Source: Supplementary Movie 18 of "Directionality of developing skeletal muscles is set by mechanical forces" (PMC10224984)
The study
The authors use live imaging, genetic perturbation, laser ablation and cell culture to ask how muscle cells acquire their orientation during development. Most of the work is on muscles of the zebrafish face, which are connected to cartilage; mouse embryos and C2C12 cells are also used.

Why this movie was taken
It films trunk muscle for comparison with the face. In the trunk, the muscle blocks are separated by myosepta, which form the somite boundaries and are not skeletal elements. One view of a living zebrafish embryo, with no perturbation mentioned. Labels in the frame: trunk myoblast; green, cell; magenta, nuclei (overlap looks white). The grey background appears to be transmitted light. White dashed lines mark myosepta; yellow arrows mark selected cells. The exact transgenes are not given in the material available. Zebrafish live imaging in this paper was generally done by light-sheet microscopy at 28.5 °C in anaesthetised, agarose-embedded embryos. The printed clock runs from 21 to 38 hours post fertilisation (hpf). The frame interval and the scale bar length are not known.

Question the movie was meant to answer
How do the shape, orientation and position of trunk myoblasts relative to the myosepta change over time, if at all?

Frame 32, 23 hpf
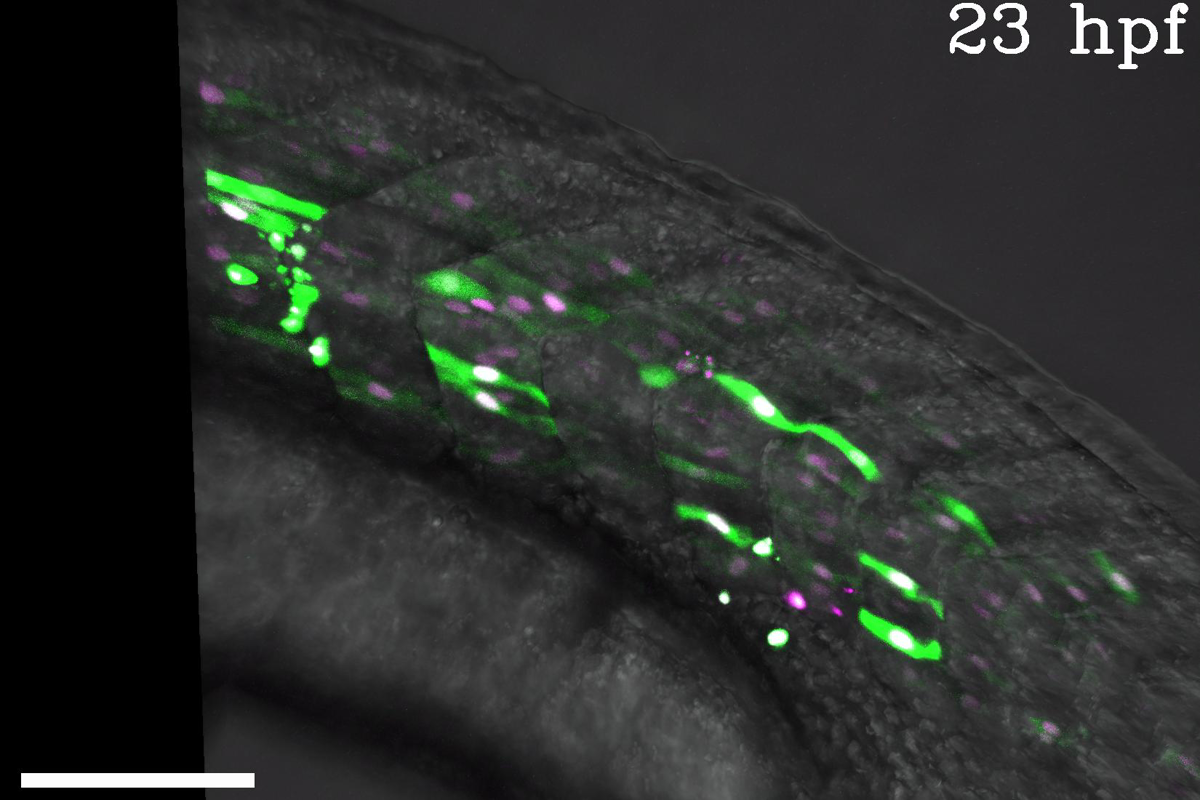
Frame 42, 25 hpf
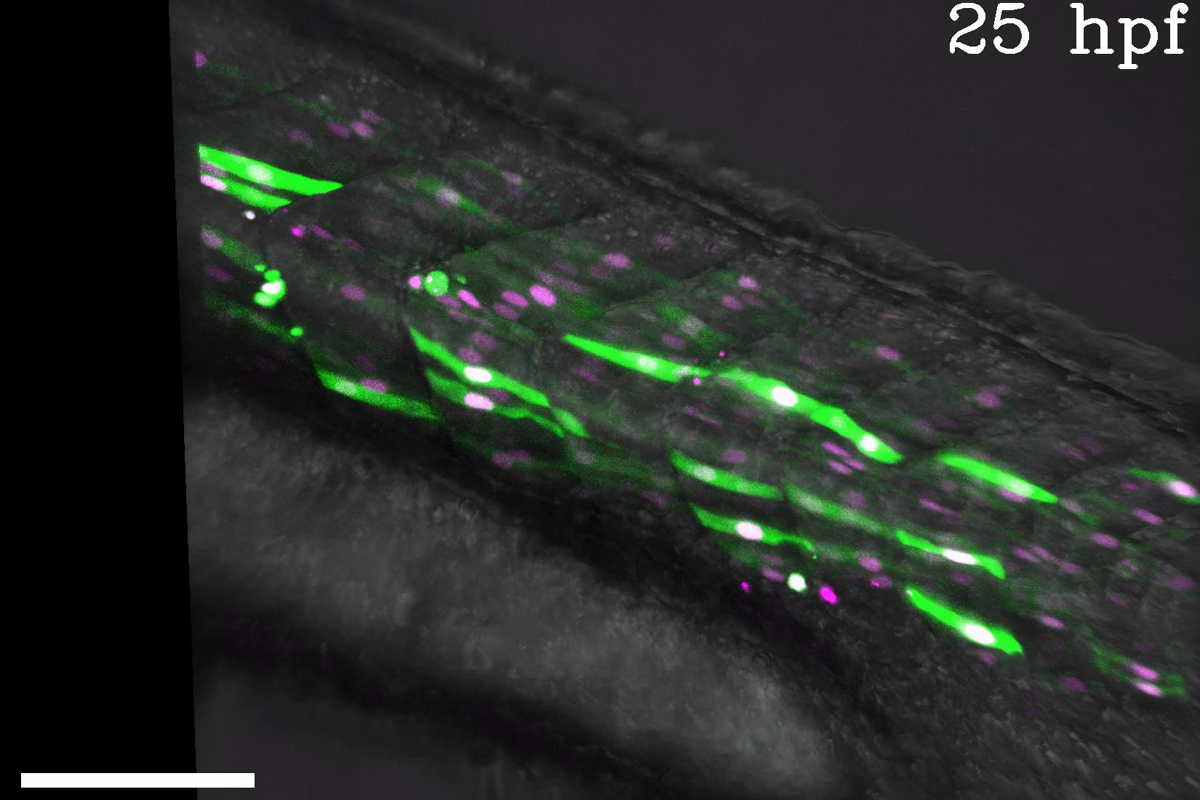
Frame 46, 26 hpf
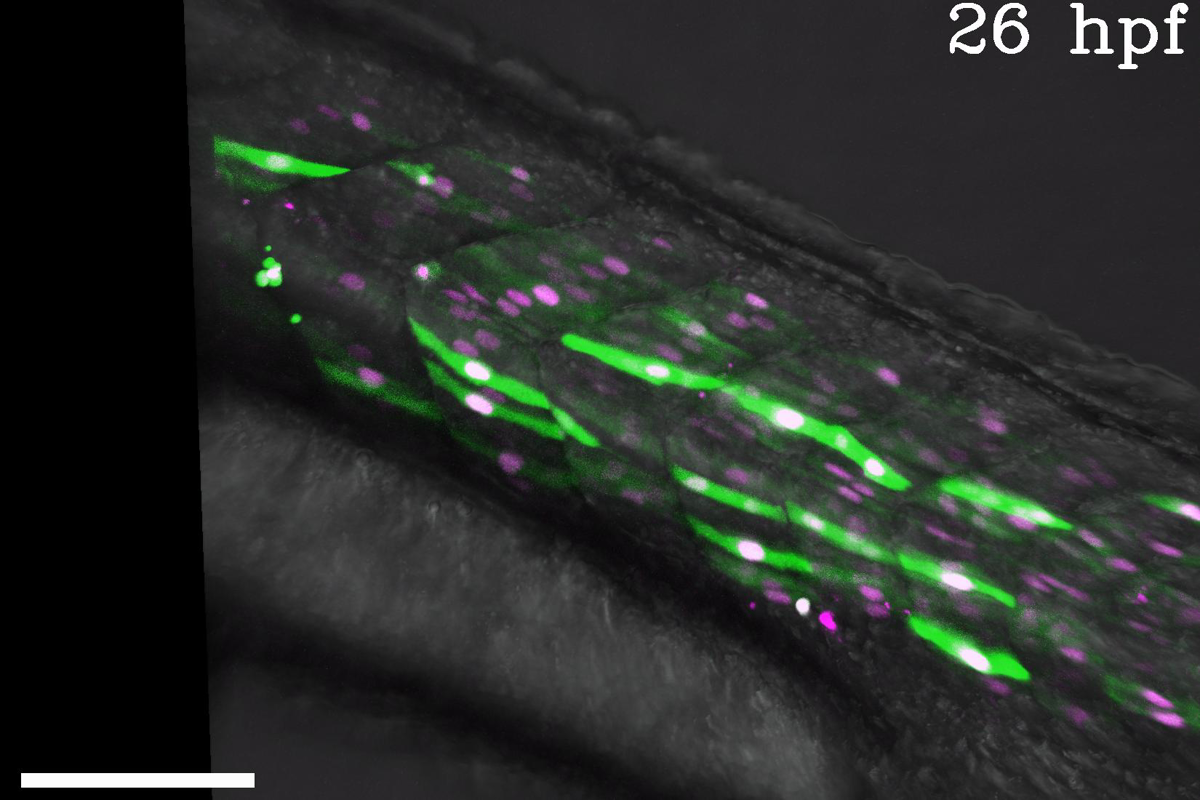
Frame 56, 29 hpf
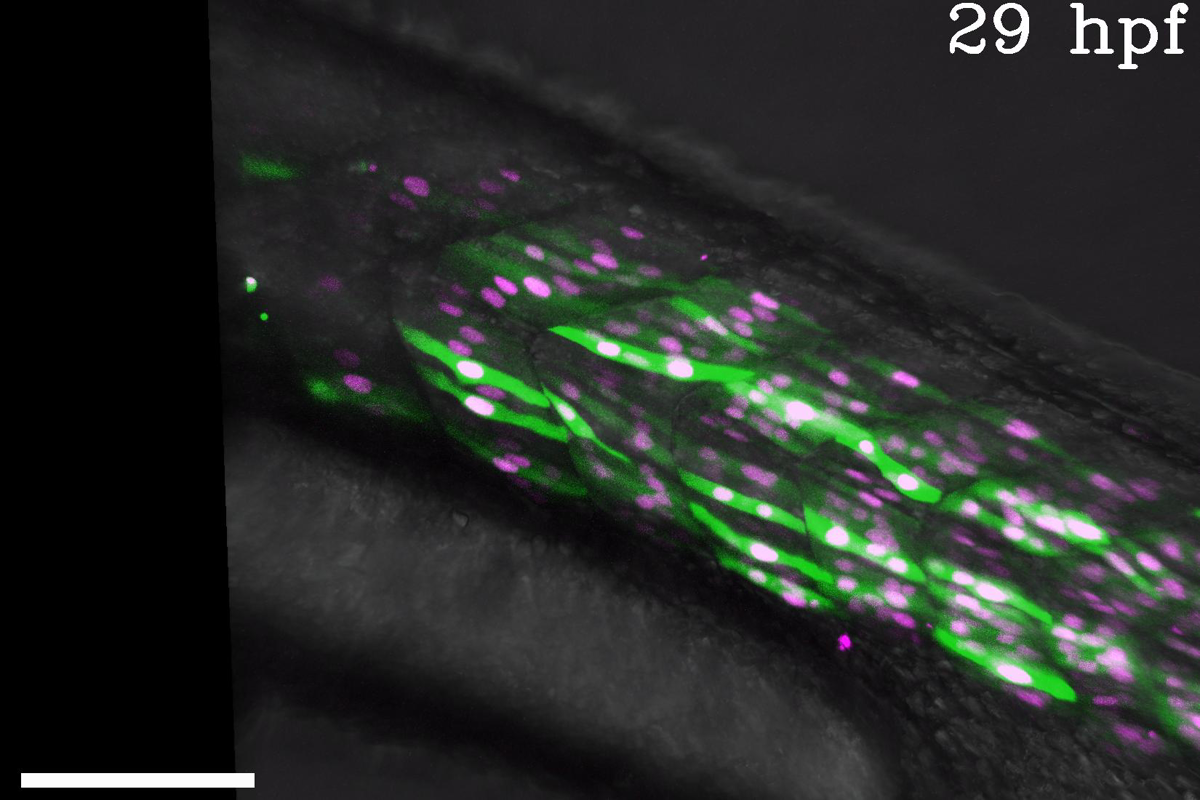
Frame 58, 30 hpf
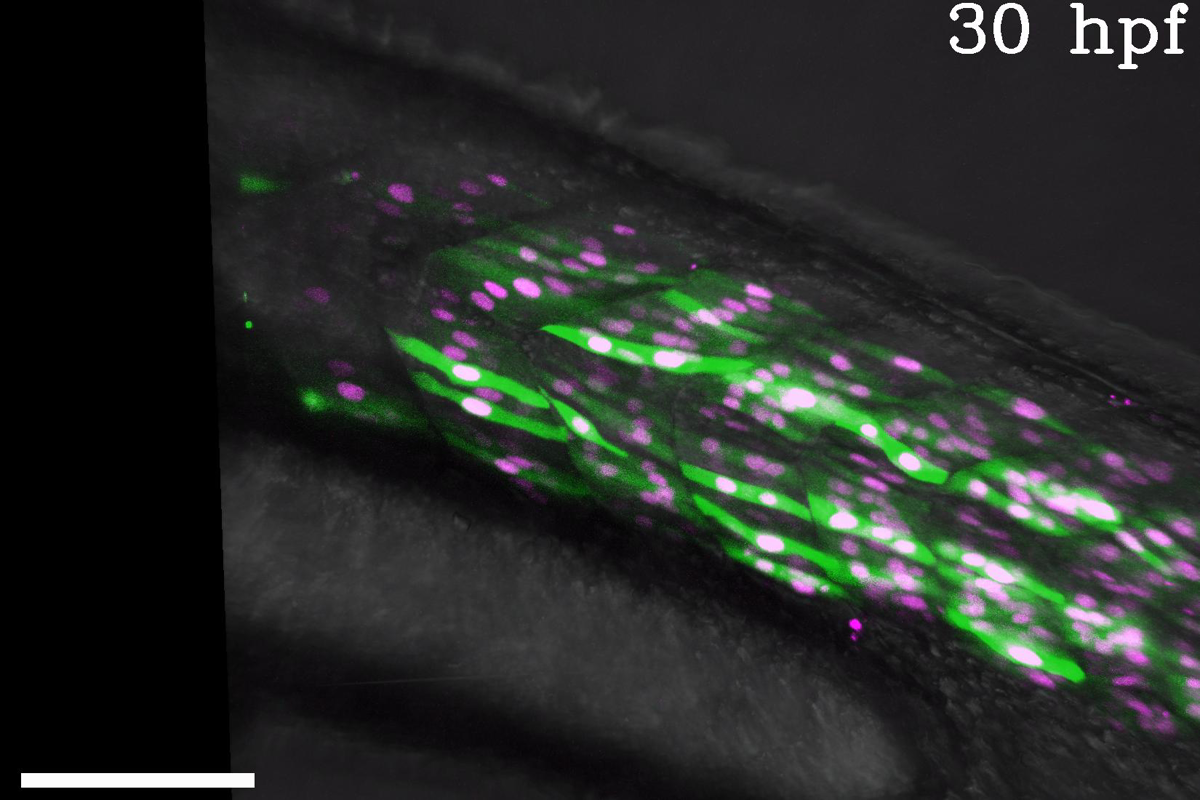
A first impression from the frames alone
One boundary-contacting rounded myoblast becomes an aligned spindle in a single imaging step. Seen: for about an hour the cell is a short body against the rear myoseptum with no steady long axis. Between two consecutive images around 23 hpf, judged about 15 minutes apart, it becomes a long spindle in line with its neighbours, then keeps extending forward. Its cell signal rises smoothly throughout. Established: zebrafish fast myoblasts elongate across the block before fusing. Inference: boundary contact comes first and a fast switch sets the axis, whereas most traceable cells are already aligned at 21 hpf. It is a single cell, and the missed step could hide rotation into the plane.

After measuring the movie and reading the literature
Apparent muscle-cell switch follows an earlier thin process
One young fish trunk muscle cell that seems to snap from round to spindle-shaped in 15 minutes already had a thin arm along the spindle's final line one image earlier, so the snap looks like that arm thickening, a way of growing described in 2008.

The trunk of a zebrafish embryo is divided into blocks, and young muscle cells stretch across a block from one septum to the next. The first reader saw one cell at the rear septum turn from a short body into a long aligned spindle in one image, and proposed that contact comes first and a fast switch sets the axis.

Tests that would settle this (3D shape, faster imaging, a boundary marker, a perturbation) cannot be run on this file. What follows is one cell in two dimensions, with three others for comparison.

The abrupt change is real. Between images 32 and 33, one 15-minute step, body aspect ratio goes from 1.6 to 5.3. Neighbours barely move, the cell is not saturated, and its summed signal rises smoothly.

The history given is not right. Images 22-31 repeat image 21. In real time the short body is there for two images, not an hour. In image 20 there is a spindle of aspect ratio 3.1 at 30 degrees, close to the final 30-32. That it is the same cell is inferred.

In image 32 a thin, dim process extends forward from the rounded body. Profiles show a ridge along about 32 degrees. Counting it, the cell is already about 81 pixels long and becomes about 94; at a stricter threshold only the body is detected. So the switch looks largely like thickening of the process.

Some measurements speak against a fixed axis. Images 19 and 21 give about 50 degrees, the body alone in image 32 gives 11, and the spindle drifts to 22 by image 35. The spindle's faint rear tip in image 20 is also near the rear septum, so contact before alignment is not excluded.

Of four cells examined, two show a thin process and then a filled spindle: the arrowed cell and, by eye, a lower one. A third may, or may simply lengthen steadily. A fourth, beside the front septum, sends out thin processes but stays short for over five hours by eye; it suggests that contact alone does not cause a fast switch.

The authors' review reply states contact and then polarization for trunk cells without measurement; Fig. 4 and Supplementary Fig. 7 do not plot it. Snow et al. 2008 showed that fast muscle precursors elongate by extending and then filling a thin protrusion (PMC2543113). What is left is a brief rounding with a retained process in one cell. Three face movies could not test it. I judge the finding already known in kind.

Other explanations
1. Contact with the rear boundary sets the axis by a fast switch: about 12%. For: spindle forms one step after the body sits at the septum; angle was 50 deg and body 11 deg before; rear tip may already touch in frame 20. Against: process along the final line in frame 32; 30 deg spindle in frame 20; 1 septum-side cell does not switch. Needs a boundary marker and perturbation; neither available here.
2. A long cell rotates or drifts into the imaged plane: about 8%. For: no z data; the frame 32 body could be foreshortened; imaging depth or projection is not stated. Against: smooth summed signal, stable neighbours, process already visible.
3. Identity error between frames 20 and 21: about 8%. For: centre moves about 22 px and angle by 20 deg. Against: only one comparable green object there, brightness rises steadily. Even then the frame 32 process still precedes the spindle.
4. Mitotic rounding: about 2%. No condensed chromatin is seen, but the nuclear label is too dim in this cell before about frame 35 to exclude it; two faint nuclei overlie it in frames 35-36, one possibly a neighbour's.
5. Artefact of the frozen frames: may explain the apparent long dwell, not the jump.

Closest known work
PMC2543113 (Snow et al., PLoS Genet 2008; opened). Same: zebrafish fast muscle precursors elongate in a fixed direction by extending a thin protrusion along the long axis which then fills or thickens (one protrusion at 80 min is thicker by 120 min), before boundary capture and fusion. Differs: dextran or ceramide label, about 20 hpf, more frequent images. Left as new, in the passages read: only that one cell body sits rounded at one septum for two images while keeping a process; and one cell beside a septum that stays short for hours.
PMC10224984 (source; opened): contact then polarization stated for trunk in the review file.
PMC6185967 and PMC4852425 (search hits only, not opened): myogenin and fusion; laminin and fibronectin at the muscle-tendon junction.

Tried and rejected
Frame repeats and stage jumps: the freeze does not make the jump. Saturation: none in this cell before frame 34. A strictly constant axis: rejected by the angles in frames 19, 21 and 35. Boundary contact as a sufficient trigger: spoken against by 1 cell only. Division: label too dim to test. Face movies 8, 9 and 16: no valid test. Not used: arrowed-cell lengths that merge with neighbours (frame 34 and frames 37 on), and front-septum cell lengths from frame 41, which also merge; its angle was 23-26 deg in frames 36-39 but 11 deg in frame 40.

